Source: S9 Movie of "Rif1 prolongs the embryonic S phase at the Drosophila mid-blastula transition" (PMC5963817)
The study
The authors film living Drosophila melanogaster embryos during the rapid, synchronous nuclear cycles and the mid-blastula transition (cycle 14), and test how replication regulators and cell cycle kinases affect the length of S phase.

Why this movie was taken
Cdc7 is the catalytic part of a kinase (DDK) required to start replication at origins in many systems, and it had been little studied in flies. The authors tagged the endogenous Cdc7 protein with GFP; the tagged stock is healthy and fertile. Green is Cdc7-GFP; magenta is His2Av-RFP, a histone that marks chromatin. No treatment is described. Single panel, one embryo, cycles 11 to 14. A z-stack was taken about every minute with a 20× air objective on a spinning disk confocal; frames are presumably projections. The printed clock runs from 0 to about 79 min (80 frames). The printed scale arrows differ between the first and last frames, so the scale is unsure.

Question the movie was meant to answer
Where is Cdc7-GFP during each nuclear cycle, and how does its signal compare from one cycle to the next?

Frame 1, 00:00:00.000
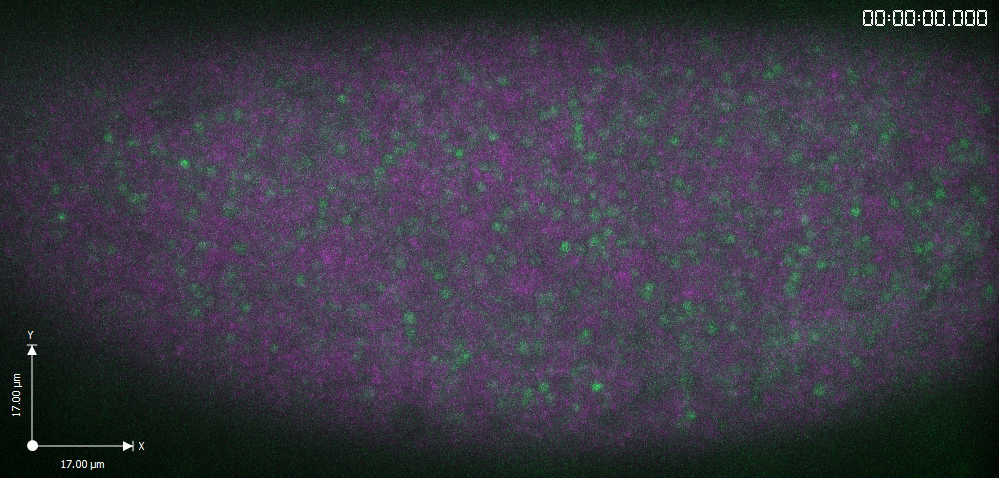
The embryo is a syncytium: at this stage its nuclei share one cytoplasm near the surface and divide almost synchronously, with no membranes between them. Maternally supplied proteins drive these cycles, which alternate S phase and mitosis without gap phases. From other work, S phase takes only minutes in the early cycles, lengthens gradually through cycle 13, then extends to roughly an hour or more in cycle 14 as Cdk1 activity falls and late-replicating sequences appear. Cdc7, with its activator (Chiffon in flies), forms DDK, which phosphorylates the MCM helicase loaded at origins so that they can fire. Cdc7-GFP expressed from the endogenous gene can show when the kinase enters nuclei and whether its nuclear level changes as S phase slows; it reports location and amount, not activity.

At the start, neither protein marks a regular array of nuclei. Cdc7-GFP is probably mostly dispersed in the shared cytoplasm, and His2Av-RFP forms only vague patches over a diffuse haze, consistent with a large maternal histone pool. The scattered GFP-channel specks vary in size and spacing and do not match the histone patches, so they are more likely autofluorescent yolk than nuclei. The embryo is probably in or near the mitosis that precedes cycle 10 interphase, when in other work nuclei have just reached the surface (PMC2578877), but this frame cannot settle the phase.

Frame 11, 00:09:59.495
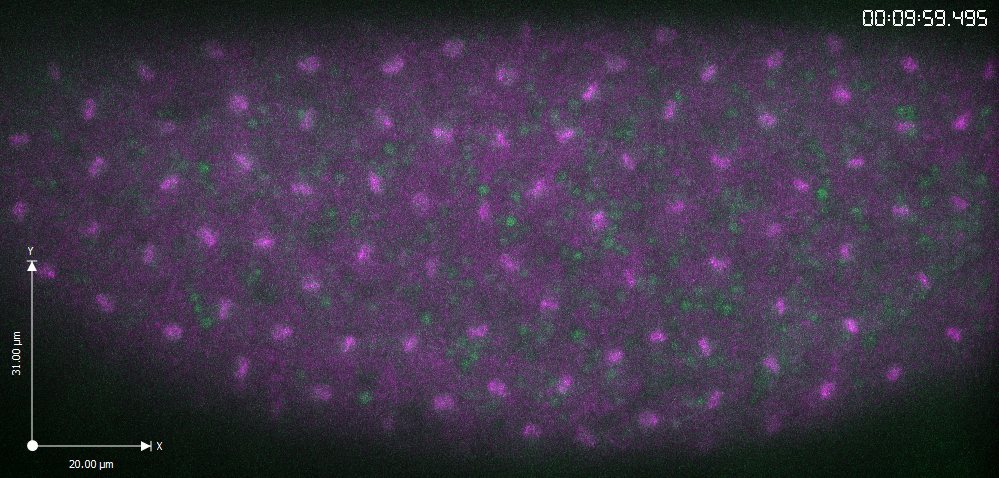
The nuclei have passed through one short interphase, cycle 10, and entered mitosis, taking up Cdc7 and then losing it. Compact His2Av spots at 3 to 4 min, still without Cdc7, fit chromatin at the end of the previous mitosis, supporting the earlier phase guess. By 5 min small nuclei already concentrate Cdc7-GFP over chromatin. From other work, S phase begins almost immediately after mitosis, so import this early would put the kinase beside loaded MCM when origins need it.

The nuclei more than double in area by 9 min and Cdc7 stays concentrated throughout, so each one's total roughly doubles or more, probably through continued import. Loss is abrupt: within the next minute His2Av marks compact, often bar-shaped chromosomes, many apparently near metaphase, while Cdc7 keeps only a faint, nucleus-sized haze. Most likely the nuclear envelope became permeable and Cdc7 spread into the shared cytoplasm; degradation is possible, but rapid return next cycle would favour redistribution. The GFP-channel specks persist between nuclei, supporting the yolk reading.

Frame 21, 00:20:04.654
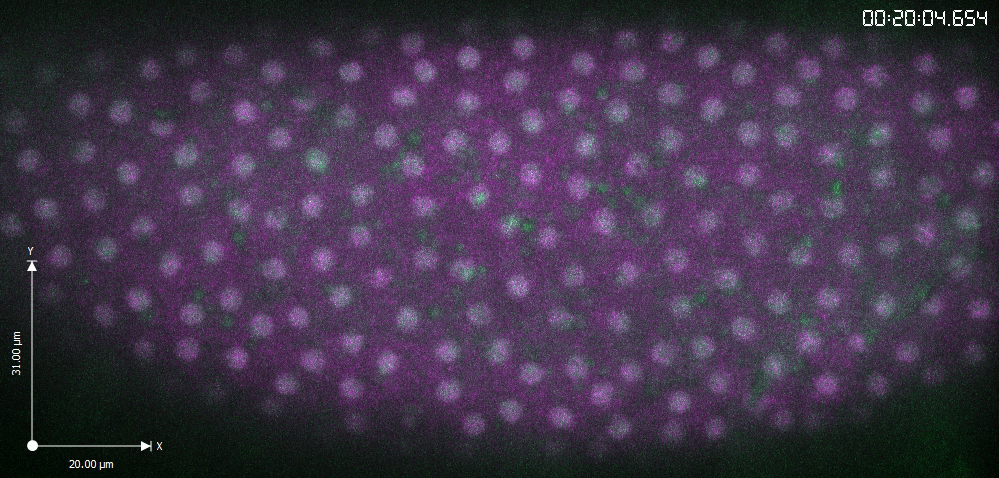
The nuclei have completed mitosis 10 and are now in interphase 11, with Cdc7 back inside about twice as many nuclei. The faint Cdc7-GFP haze around condensing chromosomes at 10 min is gone by 11. At 12 min the chromosomes carry His2Av without Cdc7 enrichment, and those toward one end of the embryo are stretching into anaphase slightly early. Sister sets are separated across the embryo by 13 min, still with little enriched Cdc7.

Return begins within about a minute: at 14 min the daughter nuclei toward the end that divided first, and along the edges, already show Cdc7, while those in the middle largely do not, so re-entry follows each region's own mitotic exit. By 15 min nearly all have it. This speed favours reuse of the shared cytoplasmic pool over destruction and resynthesis, probably by import as nuclear envelopes re-form, though early chromatin binding could contribute. The nuclei then roughly double in area through 20 min and hold the kinase, consistent with continuing import. Late in interphase each carries about two thirds of the Cdc7 its mother nucleus held. S phase is probably under way, but neither marker reports DNA synthesis directly.

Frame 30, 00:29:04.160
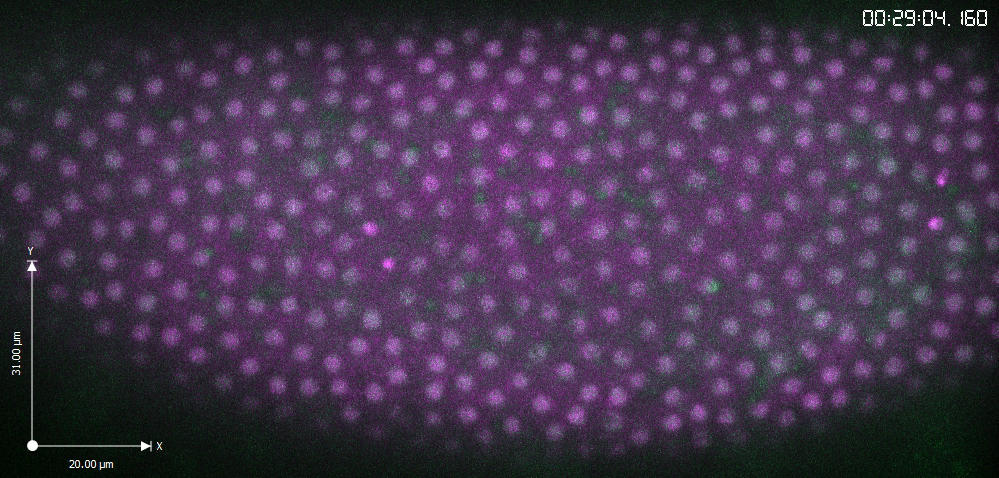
The nuclei have completed mitosis 11 and begun interphase 12, repeating the Cdc7 cycle in roughly twice as many nuclei. By 22 min their chromosomes are condensed, many as metaphase bars, and no longer enriched for Cdc7; by 24 min the sister sets have separated. Daughter nuclei regain a trace of Cdc7 by 25 min and concentrate it by 26 to 27. Its concentration then stays level through 29 min while the nuclei swell. That plateau is only about two thirds of the late interphase 11 level, and each nucleus holds about half as much. Because nuclei have doubled, their summed Cdc7 is almost unchanged, as expected if a fixed maternal pool is shared out each cycle.

Four nuclei, in two neighbouring pairs, fail this division. At 24 min each keeps a single chromatin mass while the chromosomes around it have parted, and from 25 min each is compact and His2Av-bright; one measured clearly, carried about twice its neighbours' histone signal at 25 min, as undivided chromosomes would. Cdc7 enters them late: that nucleus holds about a third of its neighbours' total at 26 min and about half by 28 to 29, when its concentration has caught up. They are slower and smaller rather than closed to import. In other work such nuclei are often dropped into the interior; that has not happened here yet.

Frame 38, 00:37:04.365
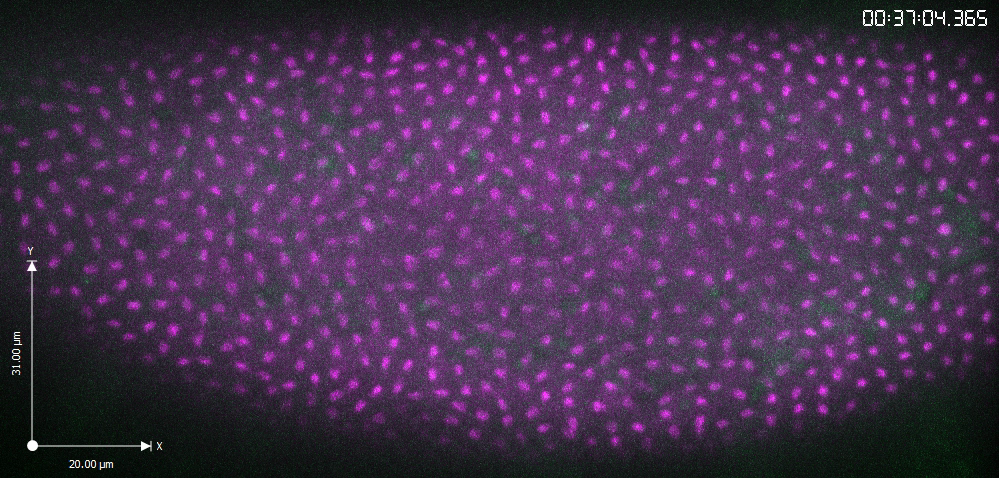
The nuclei enter and complete the chromosome segregation of mitosis 12, again losing concentrated Cdc7. They swell until 32 min with the Cdc7 level steady, so youth does not explain why it is lower than in interphase 11. At 33 min, chromosomes toward one end are already condensed while other nuclei remain round, and Cdc7 has dropped by nearly half overall. This is consistent with a mitotic wave crossing the shared cytoplasm, usually attributed to Cdk1, although a mechanical signal has also been proposed (PMC3813724). Metaphase bars keep only a weak trace at 34 min and none clearly by 35, and by 37 min sister sets have separated without regaining it.

The undivided nuclei diverge. In one pair, one nucleus shrinks and dims from 30 to 33 min, perhaps by sinking inward, while its partner swells and rounds up. In the other pair, one takes a bar-like shape with its neighbours. The two rounded survivors still hold Cdc7 at 34 min, two to five times their neighbours' remaining enrichment, and keep it longer, so they release the kinase late despite sharing the same cytoplasm.

A new group of four neighbouring nuclei, around the place the dimmed one occupied, looks dim and rounded while others form metaphase bars.

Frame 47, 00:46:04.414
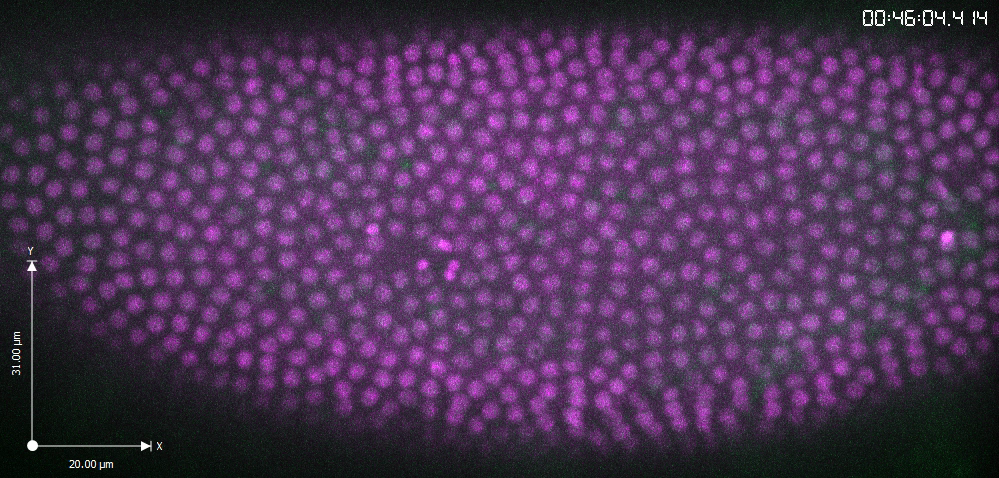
The nuclei exit mitosis 12 and take up Cdc7 again as their chromatin loosens. Already at 38 min, while still compact telophase masses, they show clear Cdc7, strongest toward the end that divided first; it reaches its full level at 39 to 42 min and then slips slightly as nuclei swell through 46 min. Cdc7 returns as quickly as before, but to about three quarters of the interphase 12 concentration, and each nucleus carries about half as much. With the number of nuclei doubled, the sum again changes little. A limited maternal pool split among more nuclei explains this better than loss of protein, although bleaching could contribute and a lower level need not mean lower DDK activity.

The group of four dim nuclei did not divide: each remains one chromatin mass at 37 to 38 min and becomes compact and His2Av-bright by 39. Two draw together by 46 min. They take up Cdc7 late and unevenly, some matching their neighbours by 41 to 43 min and others staying lower.

The two rounded survivors of the previous failed division behave differently: both are still here, and one, tracked continuously, holds about 1.7 times its neighbours' Cdc7 concentration, perhaps because undivided nuclei keep more import capacity. The other comes to overlap a normal nucleus by 45 min, by fusion or stacking.

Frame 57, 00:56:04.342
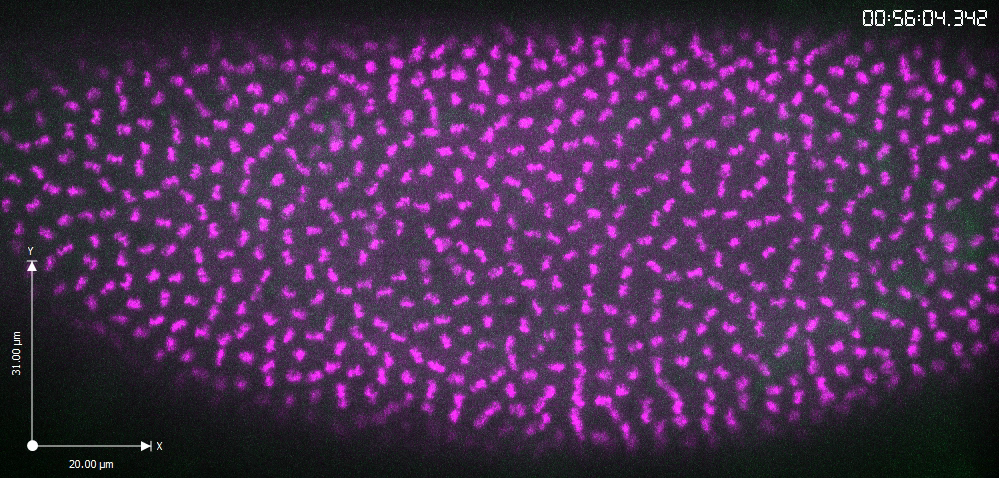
The nuclei finish a longer interphase and enter mitosis 13, losing Cdc7 again. They stop swelling at about 47 to 48 min, while the Cdc7 level eases down to roughly four fifths of its early peak by 52, yet the kinase stays nuclear for the whole interphase. At 53 min the chromosomes of one half of the embryo and along its edges are condensing and losing Cdc7, while nuclei toward the other end remain round with more of it. Nearly all have followed by 54 min, and by 56 min most form metaphase bars without Cdc7 enrichment, consistent with a fast mitotic wave and envelope permeabilization. The residual GFP signal on these very His2Av-bright chromosomes is almost nil, so the nuclear Cdc7 seen earlier is not spill-over from the histone marker.

Roughly 17 min separate the last sister separation from these metaphases, against about 10 min in the previous cycle. In other work, Chk1 lengthens these interphases while slower replication finishes, giving about 21 min for cycle 13 (PMC8228447).

The four compact nuclei stay bright until 53 min. When the others condense, one joins an oversized chromosome clump and the rest blur, perhaps lying lower. The tracked rounded nucleus again exits late: it holds about four times its neighbours' remaining Cdc7 at 54 and 55 min. The overlapped survivor condenses as one oversized clump.

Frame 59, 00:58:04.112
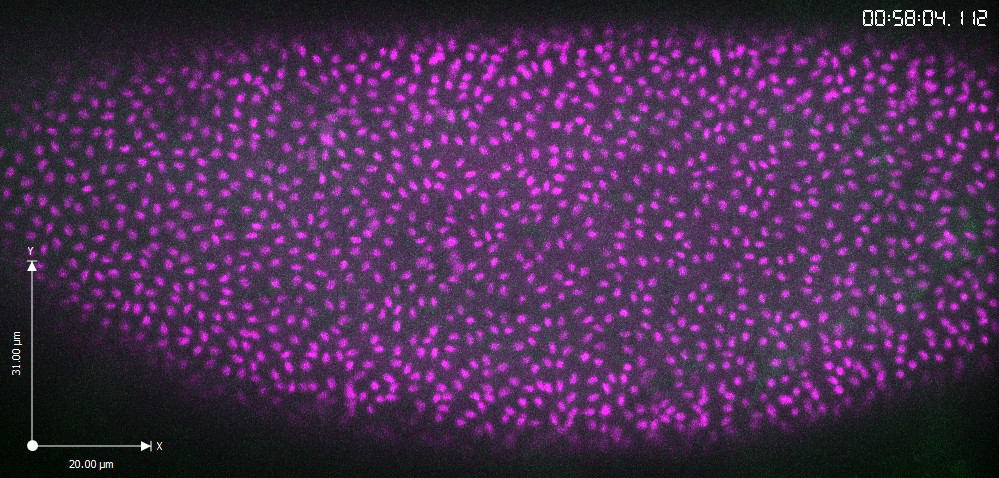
The nuclei complete chromosome segregation in mitosis 13, giving the roughly doubled nuclear population that will enter cycle 14. Anaphase crosses the embryo as a wave: at 57 min sister His2Av sets have parted through the middle and toward one end, while chromosomes at the other end are still larger, unresolved clumps, and by 58 min those have separated too. In other work, the APC/C triggers this step by destroying securin and cyclin B, which frees separase and lowers Cdk1 activity. The sister sets become smaller and brighter between 57 and 58 min, probably as they compact in late anaphase or telophase.

Cdc7 is not enriched on separating chromosomes at 57 min and most likely remains in the shared cytoplasm. At 58 min a very faint nuclear signal appears, rising most in the half that separated first, which probably marks the start of re-entry.

Faint, blurred His2Av patches persist near the earlier defective nuclei without resolving into sister pairs, which fits nuclei sinking below the dividing layer.

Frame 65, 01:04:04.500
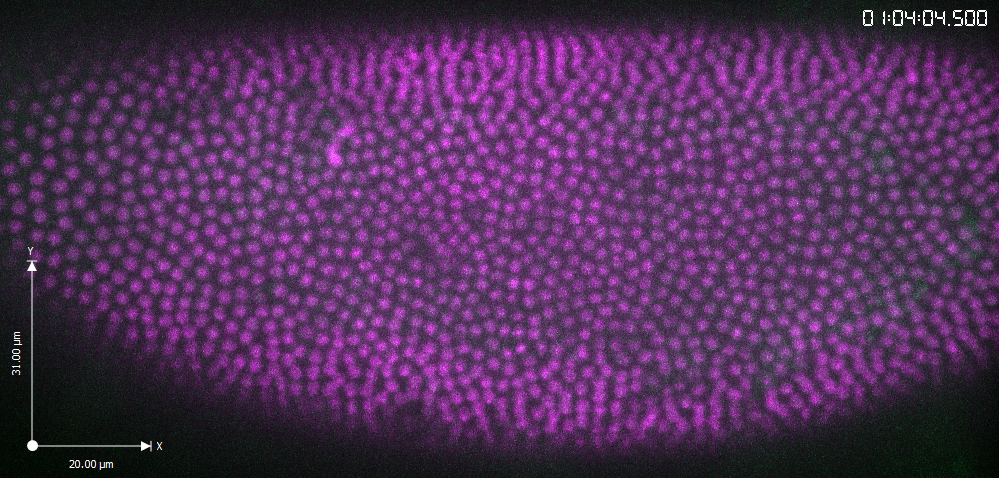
The nuclei leave mitosis 13 and begin interphase 14, the start of the mid-blastula transition. His2Av marks compact round telophase masses at 59 min. Between 60 and 62 min these loosen and enlarge, and their signal becomes more diffuse, as expected when chromatin decondenses inside re-formed nuclei. By 64 min they form an evenly spaced, crowded layer.

Cdc7 returns on the same schedule as before: the GFP channel already shows nearly every nucleus at 59 min, one to two minutes after sister separation, and enrichment peaks at 60 min. The peak is about four fifths of the interphase 13 peak. It eases slightly by 64 min, as the nuclei enlarge. Each nucleus holds less than half of its mother's amount, but there are about twice as many, so summed nuclear Cdc7 drops only modestly. The same maternal pool, split again, explains most of the change; some net loss or bleaching remains possible. In yeast, Rif1-PP1 counteracts DDK at the MCM helicase (PMC3989773), so a smaller share of kinase per nucleus could help delay late origins here, though this movie does not test that.

One pair of defective nuclei fades by 63 min, probably sinking inward. Another group merges into a bright, curved His2Av clump that persists, so not all have yet been cleared from the imaged layer.

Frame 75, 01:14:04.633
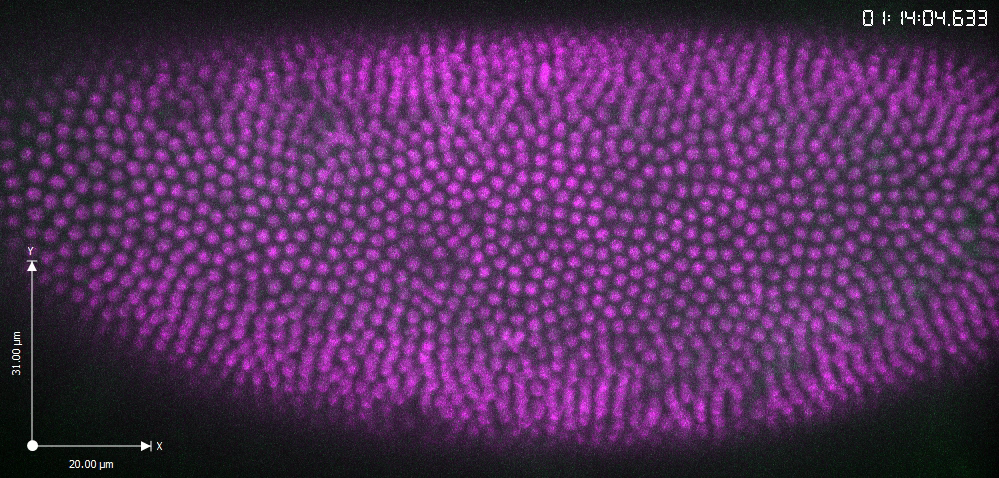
The nuclei stay in interphase 14, with none condensing or dividing, as the blastoderm settles into its longer cycle. About 17 min after sister separation, when cycle 13 chromosomes were already condensed, these nuclei are still round. In other work, Cdk1 activity stays low here while late-replicating sequences finish copying, although neither marker shows DNA synthesis.

Cdc7 remains nuclear throughout but declines slowly: its enrichment over cytoplasm falls by about a sixth between 64 and 74 min, leaving roughly three quarters of the 60 min peak. Every region still shows a nuclear GFP array at 74 min. Meanwhile the nuclei's His2Av brightens from about 65 min, probably through continued histone import, so it increasingly masks Cdc7 where the two overlap. The GFP signal between nuclei stays steady over the same minutes, so nuclear Cdc7 is not obviously leaking out into a brighter cytoplasm. Slow degradation and bleaching are both possible, and the movie cannot separate them.

The curved defective clump separates into two blurred patches by 66 to 67 min and is barely visible by 74 min, which fits delayed sinking into the interior.

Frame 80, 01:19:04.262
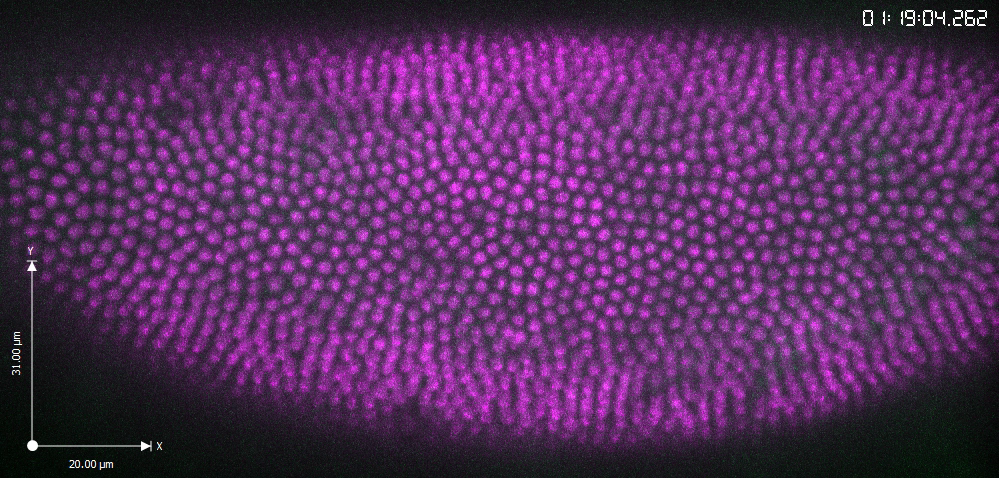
The nuclei remain in interphase 14, now past the full span of the previous cycle: 22 min after sister separation none has condensed, whereas cycle 13 nuclei had segregated their chromosomes again by about 20 min. In other work, destruction of the Cdc25 phosphatase Twine (PMC8228447) and Chk1-dependent inhibition of Cdk1 hold off mitosis at this stage, giving late-replicating DNA time to finish copying.

Cdc7 is still nuclear, though at its lowest interphase level so far: enrichment over cytoplasm has slipped to roughly 60% of the 60 min peak and about a quarter of the late interphase 11 level, and a faint GFP array still matches the nuclei. The kinase has therefore been nuclear in every interphase, lost at each mitosis and quickly regained, at a lower level from one cycle to the next. Sharing a maternal pool among doubling nuclei accounts for most of the fall between cycles; the slow decline within interphase 14 may add net degradation or bleaching. Low does not mean idle: in other work a Cdc7 inhibitor delays Rif1 release from late-replicating satellites in this same cycle (PMC9245680), so the remaining kinase probably still sets when late origins fire.

One bright, elongated His2Av body near the embryo's edge fades after 77 min, perhaps another abnormal nucleus sinking.

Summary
The syncytial embryo runs near-synchronous nuclear cycles in shared cytoplasm, and Cdc7 shuttles with them. Four mitoses are visible: 10 (chromosomes condensed about 10 min, sisters apart by 13), 11 (22 to 24), 12 (33 to 37) and 13 (53 to 58). The movie therefore starts just before interphase 10, one cycle earlier than described; cycle 11 is the first seen complete from one mitosis to the next. In every interphase, including 14, small daughter nuclei begin to regain Cdc7 within about one to two minutes of sister separation, first where division finished first. They hold it while they swell and lose it within one to two minutes as chromosomes condense, probably because envelopes become permeable. The quick returns favour reuse of a cytoplasmic pool. Interphase 13 is clearly longer, with about 17 min from sister separation to the next metaphase, against about 10 min before. From 59 min, nuclei enter interphase 14, keep a low and slowly falling nuclear Cdc7 level, and do not divide by 79 min. Known work attributes this pause to low Cdk1 and late replication.

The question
The movie answers the location part clearly. Cdc7-GFP is nuclear throughout interphases 10 to 14 (5 to 9, 15 to 20, 26 to 32, 39 to 52 and 59 to 79 min) and not clearly enriched on metaphase or separating chromosomes (11 to 13, 22 to 24, 35 to 37 and 55 to 57 min).

It answers the level part well for a single embryo. Peak nuclear enrichment over cytoplasm falls in each cycle: taking interphase 11 as 100, it is about 120 in 10, 65 in 12, 50 in 13 and 40 early in 14, slipping to about 25 by 79 min. Cdc7 per nucleus falls by about a third from 10 to 11 and then by half or slightly more per cycle. Summed over all nuclei in the same area it is nearly constant from 11 to 13 and only modestly lower early in 14, so division of a fixed maternal pool explains most of the decline between cycles. The further fall within interphase 14, with steady signal between nuclei, could be degradation or bleaching. In the merged display brightening His2Av hides Cdc7 late; the GFP channel alone shows it. These are projections from one embryo and report neither kinase activity nor replication.

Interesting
1. Four nuclei at mitosis 11, and four more at mitosis 12 around the place where one of the first had dimmed, fail to separate their sisters and stay compact and His2Av-bright (29 and 46 min). Cdc7 enters them late and in smaller total amount at first, then often reaches a normal concentration, so they are not closed to import. The failed separation is secure, its cause and any spread between neighbours are not. Imaging lamin, an import reporter and PCNA would test it, and deeper stacks would show whether the fading ones sink.

2. Undivided nuclei that round up again keep Cdc7 longer than their neighbours: two at 34 min, and one of these again at 54 to 55 min, with several times the remaining enrichment. One holds about 1.7 times the normal Cdc7 concentration in interphase 13. A nucleus may set its own exit timing despite shared cytoplasm, perhaps through local Chk1 activation by unfinished replication. Confidence is moderate that exit is late, low for the cause; nearby yolk signal could add to the GFP reading. A Cdk1 sensor with PCNA, with and without Chk1, would help.

3. Both loss and return of Cdc7 follow the mitotic wave. Chromosomes condense (53 min) and separate (57 min) earlier in one half of the embryo, and Cdc7 drops there first; after mitosis 10 it also returned first at the end that led anaphase (14 min). Cdk1 as the wave's driver comes from other work, and a mechanical signal has also been proposed (PMC3813724). Faster imaging could test whether Cdc7 exit tracks local Cdk1 activation or envelope permeabilization.

